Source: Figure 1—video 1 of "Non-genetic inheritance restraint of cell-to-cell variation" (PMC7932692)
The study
The authors built a microfluidic device to follow pairs of Escherichia coli cells side by side in the same environment for many generations, and compare their size, cell-cycle time, growth rate and protein level over time. Narrow trapping channels (30 µm long, about 1 µm wide) open at one end to a wide channel with flowing fresh medium, which feeds the cells and washes away those pushed out. Neighbouring channels are joined at their closed ends by a V-shaped connection whose tip is 0.5 µm narrower than the rest.

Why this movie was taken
It is part of the basic description of the device. One trap is shown, with the tip of the V at the top. Cells are wild-type MG1655 carrying a plasmid that expresses GFP (green), which shows the cell bodies and reports protein content. Fluorescence only; the channel walls are not visible. The printed clock runs from 00:00 to 04:57, apparently hours:minutes; this fits the 3 min interval used in LB medium (usually at 32°C), but the medium is not stated for this movie. Scale bar 2 µm.

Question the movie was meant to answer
How do the cells in the trap, especially those at the tip of the V, grow, divide and move over time?

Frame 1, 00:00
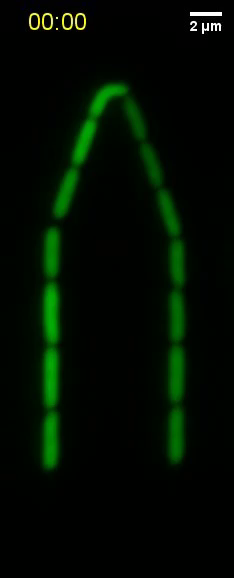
Each arm of this trap holds a single file of *E. coli*, a rod that elongates along its side walls, divides at mid-cell and leaves two daughters end to end. Medium flows past the open ends, so nutrients must diffuse inward past the outer cells. Growth of the inner cells should push the file outward until the outermost cells are washed away. The cell at the tip is the key one: if it divides across the apex, its daughters enter opposite arms and found two related lineages that can be compared in the same environment. The movie tests whether that happens and whether cells held there grow normally.

About fourteen cells, seven per arm counting the tip cell with the left, now fill the trap. Most are smooth rods roughly 3–4 µm long with no sign of filamentation, as expected of a dividing population. The tip cell is bent over the apex, its body mostly in the left arm and one pole meeting the first right-arm cell. GFP is higher in most left-arm cells, with a sharp step between touching cells at the apex, which uneven illumination would not easily produce. The arms probably hold different lineages that inherited different GFP or plasmid content, though one frame cannot show ancestry.

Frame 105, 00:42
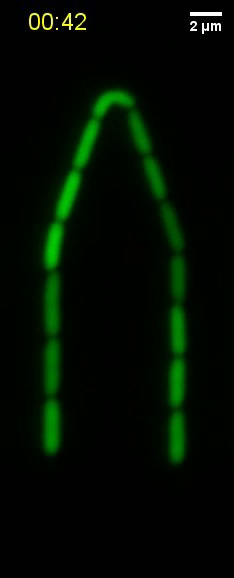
All of the inner cells went through about one round of growth and division, and the growth pushed the older outer cells out of the trap. The cells elongated throughout, even while dividing. Most pinched at mid-cell and separated by 00:24–00:27, and the two innermost right-arm cells followed by about 00:33. They have since regrown to near their starting lengths, so a generation takes roughly 40 min here. Each arm still holds about seven cells, so growth inside is balanced by loss at the open end.

The tip cell also divided, by about 00:27, but its septum formed in the left arm, so both daughters stayed on that side. One still bends over the apex, now more centrally, which could let its next division split the pair between arms.

Sister cells keep similar GFP as they move outward together: the brightest left pair descends from the tip cell's former neighbour, and the dimmer cells beyond come from the next founder. The earlier arm-wide GFP difference therefore looks more like a difference between families within each file. It is not fixed either: the family next to the tip on the right gains about 40% in GFP while the next family out stays dim, so synthesis there has probably outpaced dilution.

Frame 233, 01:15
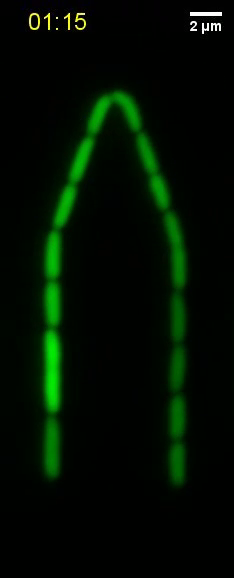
The tip cell has now divided across the apex, so its two daughters sit in opposite arms and found the paired lineages the device was built to follow; the authors' own labels mark them as sisters at 01:12. It grew from about 3 to 6 µm over the bend without pausing, narrowed from 01:06 and split by about 01:12, roughly 45 min after the last round, in step with its neighbours. The daughters look similar in length and GFP, as expected if the septum cut a shared cytoplasm near mid-cell. FtsZ placement, set in *E. coli* by the Min system and nucleoid occlusion, therefore probably still works in this bent cell. The daughters' new poles face each other at the tip, and their old poles point outward.

Most inner cells also divided, and growth expelled the outermost cells from both arms. Timing differs even within a family: the brightest left cell is only faintly constricted at its middle, though its sister began to narrow by 01:03 and separated by about 01:12. It is also visibly brighter than that sister's daughters, so the earlier claim that sisters keep similar GFP was too broad.

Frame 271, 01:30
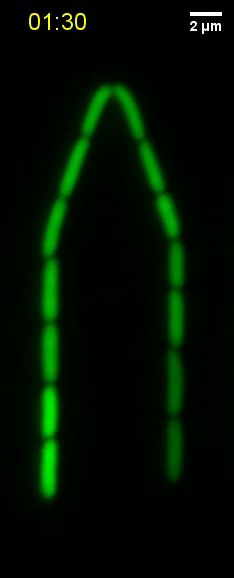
The two tip daughters are now in the growth phase of their cycle, each elongating by about a fifth in 15 min. That is a little less than the quarter to a third gained by the inner neighbours, so the narrow tip may slow them slightly, or the gap forming between them may hide some of their length. Neither has crossed the apex: their new poles still face each other there, now with a clear dark gap, so the paired lineages remain in opposite arms. Their lengths and GFP stay similar.

Three cells still had a division to finish. The second right-arm cell separated by about 01:21, and a longer one beyond it by about 01:24, its outer daughter somewhat longer. The bright left cell deepened its mid-cell constriction from 01:18 and separated by 01:27–01:30, giving two equally bright daughters.

Growth pushes both files outward, and the trap loses one outer cell on the left and two on the right, leaving seven per arm. GFP remains steady in the left cells, so synthesis probably keeps pace with dilution there, but it rises by about 12% in the right pair next to the tip daughter.

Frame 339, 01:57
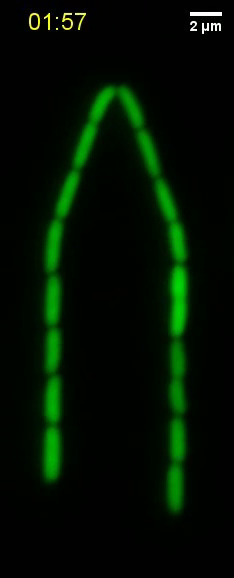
The two tip lineages have each completed another division, and this time each septum forms inside its own arm, so the split between arms is kept and both families now hold two cells. The right tip cell constricts by about 01:48 and separates by 01:54–01:57; its sister on the left is just separating at 01:57, so both take 42–45 min from their shared birth. The sisters thus stay close in timing without being locked together.

On the left, divisions run from the outer cells toward the tip between about 01:42 and 01:57. On the right, one bright cell lags, constricted but not visibly separated, though it is about as long as neighbouring sister pairs. It has brightened steadily by over 20% since 01:30, starting before it reached the bend, while the next cell out passed the same place without brightening. New GFP is therefore likelier than an effect of shape or focus.

Growth and outflow have expelled three left cells and two right cells, including both very bright and both dimmest ones, so position rather than GFP probably decides which families persist. As one leaving cell bends at the right mouth at 01:42, the three cells inside it jump outward by about 1.5 µm or more and a 1 µm gap opens where the arm begins to bend. Flow on the leaving cell probably tugged them. The gap parts the bright cell from its sister, so recent sisters are not firmly held together.

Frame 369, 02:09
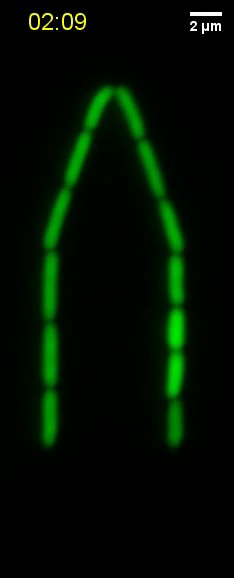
Both files are in the growth phase between rounds of division. Nearly all retained cells have lengthened by about 15–30% in 12 min without dividing, in line with a doubling time near 40 min. The tip sisters keep pace at roughly a fifth and stay in opposite arms, so the tip still shows no clear growth penalty.

The lagging bright cell is the exception: it separates between about 02:03 and 02:09. Its two halves lengthened as much as the neighbours while the septum closed, so cell division was late, but elongation was not slow.

Both daughters stay bright between dimmer cells in the same straight channel, the inner slightly the brighter. This fits GFP made by the mother and shared out at division, because neighbours in the same place and focus remain dim.

Each cell is pushed by the growth of all those behind it: the second left cell's inner pole moves about half a micrometre, the sixth's nearly 4 µm. Two left and three right cells have left, apparently carried off whole by the flow. Apart from septa already closing at 01:57, only one division was completed, and six and seven cells remain.

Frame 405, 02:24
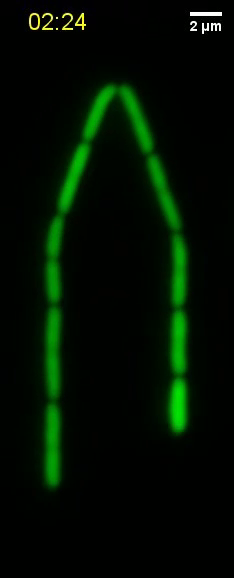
Both files are late in the growth phase, and the next round of division is starting in the left arm. Most retained cells have lengthened by about 25–40% in 15 min, still consistent with doubling near 40 min. The third left cell pinched while lying around the bend into the straight channel and separated by 02:21–02:24, giving two similar daughters, so mid-cell septum placement again appears to tolerate curvature. The next left cell is about as long as those two daughters combined but only faintly narrowed at its middle, so length alone does not set when a cell separates.

The tip sisters remain in opposite arms and have not divided; the right one has lengthened slightly more, though the difference is near measurement error. The inner bright right cell grows like its neighbours, so its high GFP carries no obvious growth cost.

One left and two right cells have left, including that bright cell's sister. With no right-arm division, six and five longer cells remain.

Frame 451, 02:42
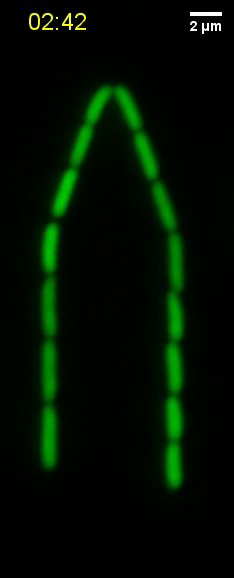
The tip lineages complete another generation, so the two sisters born across the apex at 01:12 now each have four descendants in a row, all in their own arm. In both families the outer cell divides first, by about 02:33 on the right and 02:36 on the left. The right apex cell, slightly longer at 02:24, separates by 02:36–02:39 and its left counterpart by about 02:42. That lead of several minutes repeats the order of the last round and is consistent with size helping to time division. Generations remain near 40–45 min at the tip.

The other retained right cells also divide, the outermost last, by about 02:42, so division order does not simply follow position. The long, faintly narrowed left cell separates by about 02:36. The left pair born near 02:24 has only elongated, by roughly 40%, being mid-cycle.

The second left cell's daughters stay brighter than the apex pair, a modest difference between close relatives that may reflect uneven GFP inheritance or focus. At 02:42 a gap of about 0.7 µm already separates these two new sisters. The very bright right cell is washed out, ending its line here, and two left cells also leave. Seven and eight shorter cells remain.

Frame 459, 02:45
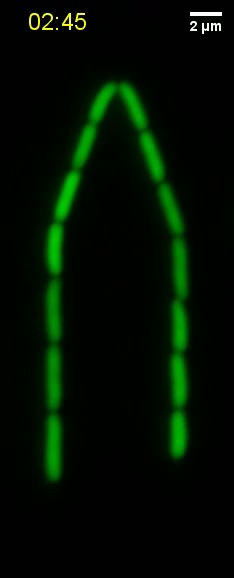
Both families are in early regrowth after the recent round of division, and no new septum completes in these 3 min. From the apex outward, the retained cells lengthen each file by about 4–5%, or roughly 1 µm, as expected for a doubling time near 40 min. The eight tip descendants stay four to an arm, with the founding split intact.

The only loss is the outermost right cell, born by about 02:42. Its sister stays and now forms the end of the file, so division at the mouth had just separated one lineage that is kept, for now, from one that is washed away. Growth would have carried the lost cell further out than the left file's end cell, which remains, so flow probably takes cells once they protrude far enough. Seven remain per arm.

The left pair born near 02:24 and the cell beyond it are now about 4 µm long without a clear constriction, and so probably next to divide.

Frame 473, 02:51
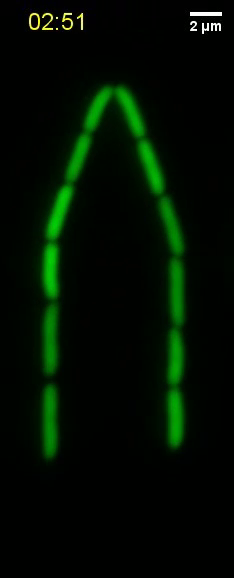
Steady elongation without division continues. Six minutes of growth lengthens the right file, from apex to sixth cell, by roughly 11%, close to that expected for a 40 min doubling. The eight tip descendants stay four to an arm.

Each arm loses its outermost cell by 02:48, leaving six. On the right, this removes the last of the pair born by about 02:42; on the left, the departing cell had seemed near division but leaves without visibly dividing.

As that left cell goes, its inner neighbour jumps outward more than growth alone would carry it, opening a gap of about 1.5 µm. Flow or drag from the departing cell probably pulled it. The break parts the two sisters born near 02:24, so they no longer hold to each other. The detached cell then keeps elongating in place while the file behind advances and halves the gap by 02:51, so growth seems to move a cell mainly through end-to-end contact, and a separated cell still grows normally.

The left pair born near 02:24 reaches roughly 4.5 µm, still without a clear constriction.

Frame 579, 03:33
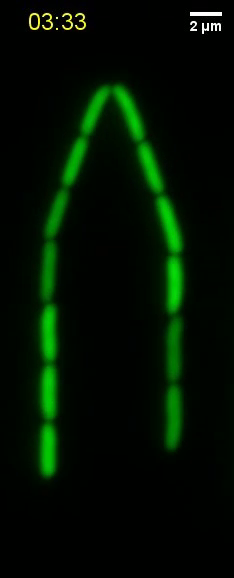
Both files are now made up only of the two families founded across the apex at 01:12, because a further round of division has expelled every older cell, on the right by about 03:06 and on the left by 03:18. Nearly all the inner cells divide between about 03:09 and 03:24, the right apex cell by 03:18 and the left by 03:21, roughly 35–45 min after birth, giving eight left and seven right descendants. Outflow then leaves seven and six, already elongating again.

The exception is the fourth right cell. Its sister divides by 03:12, but it grows from under 4 µm at 02:42 to nearly 8 µm by 03:27 with no resolved septum, then is washed out about 54 min after birth. Its elongation rate still fits a doubling time near 40 min, so a delay in division, probably at septum assembly or closure, did not slow growth.

Both files break in this interval. By 03:03, just after an outer left cell has gone, three cells shift together, opening a gap of about 1.2 µm where the arm begins to bend. By 03:06, as the right end cell leaves, the fourth right cell jumps about 1.4 µm away from its sister's side of the file. Growth closes both gaps by 03:12, further evidence that flow or drag pulls the ends.

GFP differences pass through division: the second left cell loses nearly a fifth of its GFP as it grows, and its daughters stay dim beside the brighter neighbouring family; the third right cell's are dim too. Inheritance thus contributes beyond channel position.

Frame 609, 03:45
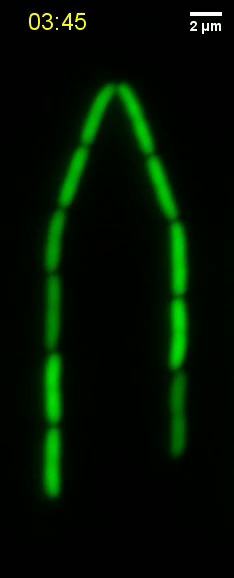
Both families are in mid- to late growth phase, and no new division completes. Most retained cells lengthen by about 20–30% in 12 min, as expected for a doubling time near 40 min. The apex sisters gain about a fifth each and stay in opposite arms. The outermost right cell, now the longest at about 5 µm, shows the clearest mid-cell waist, probably early septum constriction, in keeping with size helping to time division.

The left file loses its end cell by 03:36 and the right by 03:39, leaving six and five. The right loss removes the dim end cell's sister. As it goes, the three cells inside it shift outward together, opening a gap near 1 µm, so drag seems to pass along touching cells. This gap opens where the arm begins to bend, as on the left around 03:03 and on the right at 01:42, so the bend may hold the inner cells back. The gap nearly closes by 03:42 as the inner file advances and the third cell elongates back into it.

The dim and bright cells stay distinct, so GFP synthesis probably still balances dilution.

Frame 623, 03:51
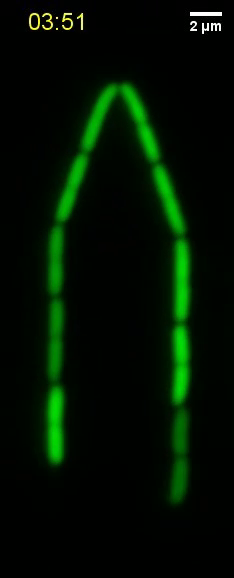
The next round of division is now under way in both families, and elongation continues through it: each retained file lengthens by about 12% in 6 min, still close to a 40 min doubling. The dim right end cell, whose waist appeared at 03:45, narrows further at 03:48 and looks separated by 03:51. It leaves two nearly equal daughters of just under 3 µm, so that early waist was indeed a forming septum. Their similar low GFP again fits a shared inheritance.

The bright cell behind it and the right apex cell both narrow at mid-cell from 03:48, and the dim fourth left cell follows by 03:51. The left apex cell, about 4.5 µm against its counterpart's 5 µm or more, shows no clear waist. The longer right apex cell also led last round, so size probably still helps time division, though a family difference could contribute.

Outflow takes the bright left end cell by 03:48. No gap opens behind it, so a departing cell does not always drag its neighbours. Five and six remain.

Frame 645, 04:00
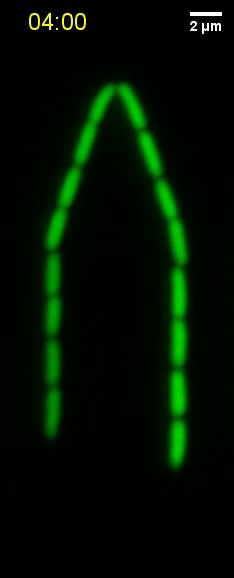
The round of division is now nearly complete: all four inner cells in each arm divide, leaving eight shorter daughters per arm, with the left apex septum the last to close. The right apex cell separates by about 03:57, while its counterpart narrows from 03:54 and is still closing at 04:00, so the longer apex cell leads again. Both take roughly 40 min from birth. Meanwhile both files lengthen by about 18% in 9 min, so cells keep elongating at the usual rate while septa close.

Outflow removes the older ends. The outermost dim right cell swings into the flow at 03:54, while a gap of about 1 µm opens behind its sister, which is gone by 03:57. The departing cell probably dragged its sister, while the bright cells behind kept a steady advance. The bright left end cell is clearly constricted by 03:57, but is washed out by 04:00 before separation can be seen.

By the divisions followed so far, each file now descends from whichever daughter lay nearest the apex at 01:57. Position at the tip thus decides which lineages persist, as the dim left family survives while brighter relatives leave.

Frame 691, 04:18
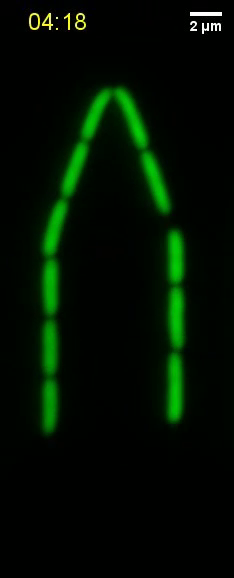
Both families have moved from birth into mid-growth: the last septa, including the left apex cell's, close by about 04:03, and no new division begins. The retained left and right files each lengthen by about 35% in 18 min, not counting the open gap, almost exactly what a 40 min doubling predicts. The apex sisters stay in opposite arms. The right one, which divided first, remains longer (about 4.1 against 3.5 µm), so it probably leads the next round again. The dim left family gains about 15% in GFP, so its low level is beginning to recover.

Each arm loses its outermost cell by 04:03. The left loses one more and the right two more by 04:18, leaving six and five. Both later right losses pull neighbours outward: two cells shift by 04:12, then three by 04:18. The first gap, about 1.4 µm, mostly closes within one frame as the inner file advances and the detached cell elongates back into it. The second, about 1.2 µm, is still open.

Both main breaks fall between sister pairs, but a smaller one of about 0.7 µm opens at 04:12 between two sisters born around 04:00, so sisters are not firmly held together. The second main break lies where the arm begins to bend, like several earlier ones, so bend friction is the likelier influence. The two innermost right cells are not pulled along, so drag spares the apex lineage.

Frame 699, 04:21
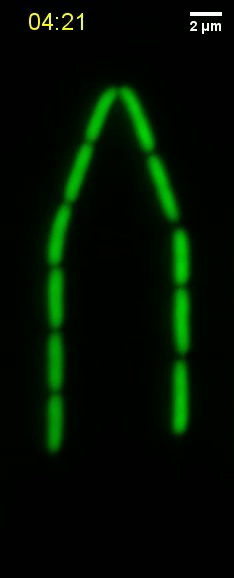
Growth is rejoining the broken right file while both families stay in the growth phase, with no division or washout, so six and five cells remain. The left file lengthens by about 5% in 3 min, again matching a 40 min doubling. The two inner right cells and the detached three beyond the gap each gain a similar 5–6%, so losing end-to-end contact does not slow elongation.

The gap shrinks from about 1.2 µm to roughly 0.8 µm, mainly because the inner pair advances. The detached group's inner pole hardly moves, so most of its elongation carries its outer end toward the mouth, with little of the growth back into the gap seen last time. Residual drag or flow probably biases it outward; a small gap also opens in front of the outermost cell.

The apex sisters remain in opposite arms, the right one still longer. The outermost right cell is longest, at about 4.7 µm, but has no clear waist.

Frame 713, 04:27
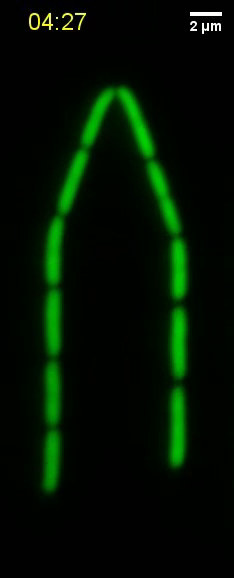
The right file has regained end-to-end contact at its main break, and its inner cells are entering the next round of division. By 04:24 growth of the inner pair nearly closes the gap, while the detached cells' outer end moves only about 0.3 µm. Once contact returns, that end advances nearly 2 µm by 04:27, a further sign that cells move outward mainly when pushed from behind. The advance exceeds that of the left end, about 1.2 µm, and smaller gaps of about 0.7 µm appear on both sides of the fourth cell, so a pull from flow probably adds to the push. One of these gaps parts sisters born by about 04:03.

The right apex cell's sister, now about 5 µm, shows a clear mid-cell waist, probably its septum constricting about 30 min after birth. The outermost right cell is equally long but lacks one, so length alone does not set the timing.

The left file lengthens by about 11% in 6 min, again fitting a 40 min doubling. With no separation or washout, six and five cells remain, and the apex sisters stay in opposite arms.

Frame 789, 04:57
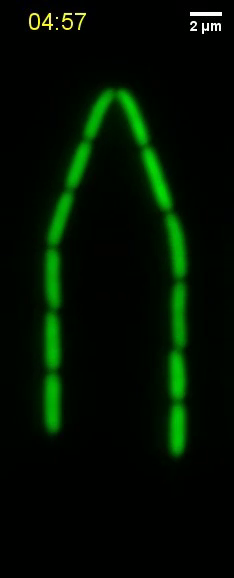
The fifth division since the founding split at 01:12 is now complete at the tip, and the two families still keep to opposite arms. That averages about 42 min per generation. The waist on the right apex cell's sister was a forming septum: it separates by about 04:33, whereas the similarly long apex cell divides only by 04:39–04:42, so sisters can differ by several minutes. The left apex cell follows by about 04:45, so the right one leads once more.

The other inner cells divide between about 04:42 and 04:51. The third right cell, the shortest at birth (about 2.8 µm), is among the last: it takes about 45 min, adds roughly 3 µm and separates at nearly 6 µm, while the apex cell's larger sister, about 3.3 µm at birth, divides sooner at a similar length. In other *E. coli* work, cells add a roughly constant size per cycle whatever their birth size (PMC4672070), so smaller newborns need longer; that may apply here, though added length varies between cells. The later birth explains why the third cell's daughters are still the shorter pair.

Files lengthen by about 30% per 15 min, right through septation. Outflow leaves six per arm, all descended from the three innermost cells of 04:27. The right end pair is gone by 04:51 without opening a gap, so drag again is not inevitable.

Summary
Each arm holds a single file of *E. coli* that elongate, divide at mid-cell and push older cells toward the open mouth, where flow carries them off. Growth is balanced by loss, leaving about five to nine cells per arm. At 00:00 one cell bends over the tip. Its first division, by about 00:27, leaves both daughters on the left, but the next, by 01:12, falls across the apex and puts one daughter in each arm. These daughters found two families that divide five more times at the tip, around 01:57, 02:39, 03:20, 04:00 and 04:42, averaging about 42 min per generation. By about 03:18 their descendants have replaced every older cell. The pole each founder formed at the apex in 01:12 stays there, so the apex cells inherit an ageing pole, with no visible slowing over five generations. Which lines persist depends on closeness to the tip rather than GFP: the dim left family remains at 04:00 after brighter relatives have gone.

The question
The movie answers it clearly for this trap. Cells at the tip double in length in about 41 min, against 38–41 min for cells further out, divide every 40–45 min and stay rod-shaped despite the bend. The decisive event is the division across the apex at 01:12; 01:57, 02:51, 04:00 and 04:57 show its two families still in opposite arms. The apex cells of the two families divide within about 3–6 min of each other, and the right one leads in all five rounds. It was usually the longer, so size may explain the lead. Outward movement comes mainly from growth behind each cell, with flow removing the ends. How often a tip cell divides across the apex, or how closely sisters usually match, is only partly answered: this is one trap, with one such split.

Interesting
1. Division can lag while growth continues. One right-arm cell reaches nearly 8 µm by 03:27, about 54 min after birth, with no resolved septum, yet elongates normally. This could mean a fault in septum assembly or closure. The delay is fairly certain, its cause unknown. Labelled FtsZ and DNA, with a membrane dye, would show which step stalls.

2. Flow or departing cells sometimes pull neighbours outward. Of eight breaks near 1 µm or wider, four (01:42, 03:03, 03:39 and 04:18) open where the arm begins to bend, a stretch holding only about a tenth of cell junctions, so bend friction probably helps choose the break. Three others of the eight or their like part recent sisters: 01:42, 02:48 and 03:06 all split a sister pair or its descendants, so sister adhesion is not supported. The pull is likely, the friction a guess. Varying flow and bend angle would test it.

3. GFP differences follow families through division, as in the dim end cells at 03:33–03:54, but they drift over one or two generations. The right cell next to the tip at 00:00 founds a family whose GFP rises by about half by 01:12, and a left branch dims by nearly a fifth from 02:42 to 03:21, then recovers by 04:18. Neighbours passing the same places do not change alike, so position and focus explain little. Changing plasmid number or expression could explain it, but nothing here reports either. A chromosomal GFP beside a plasmid-borne second reporter would separate these.

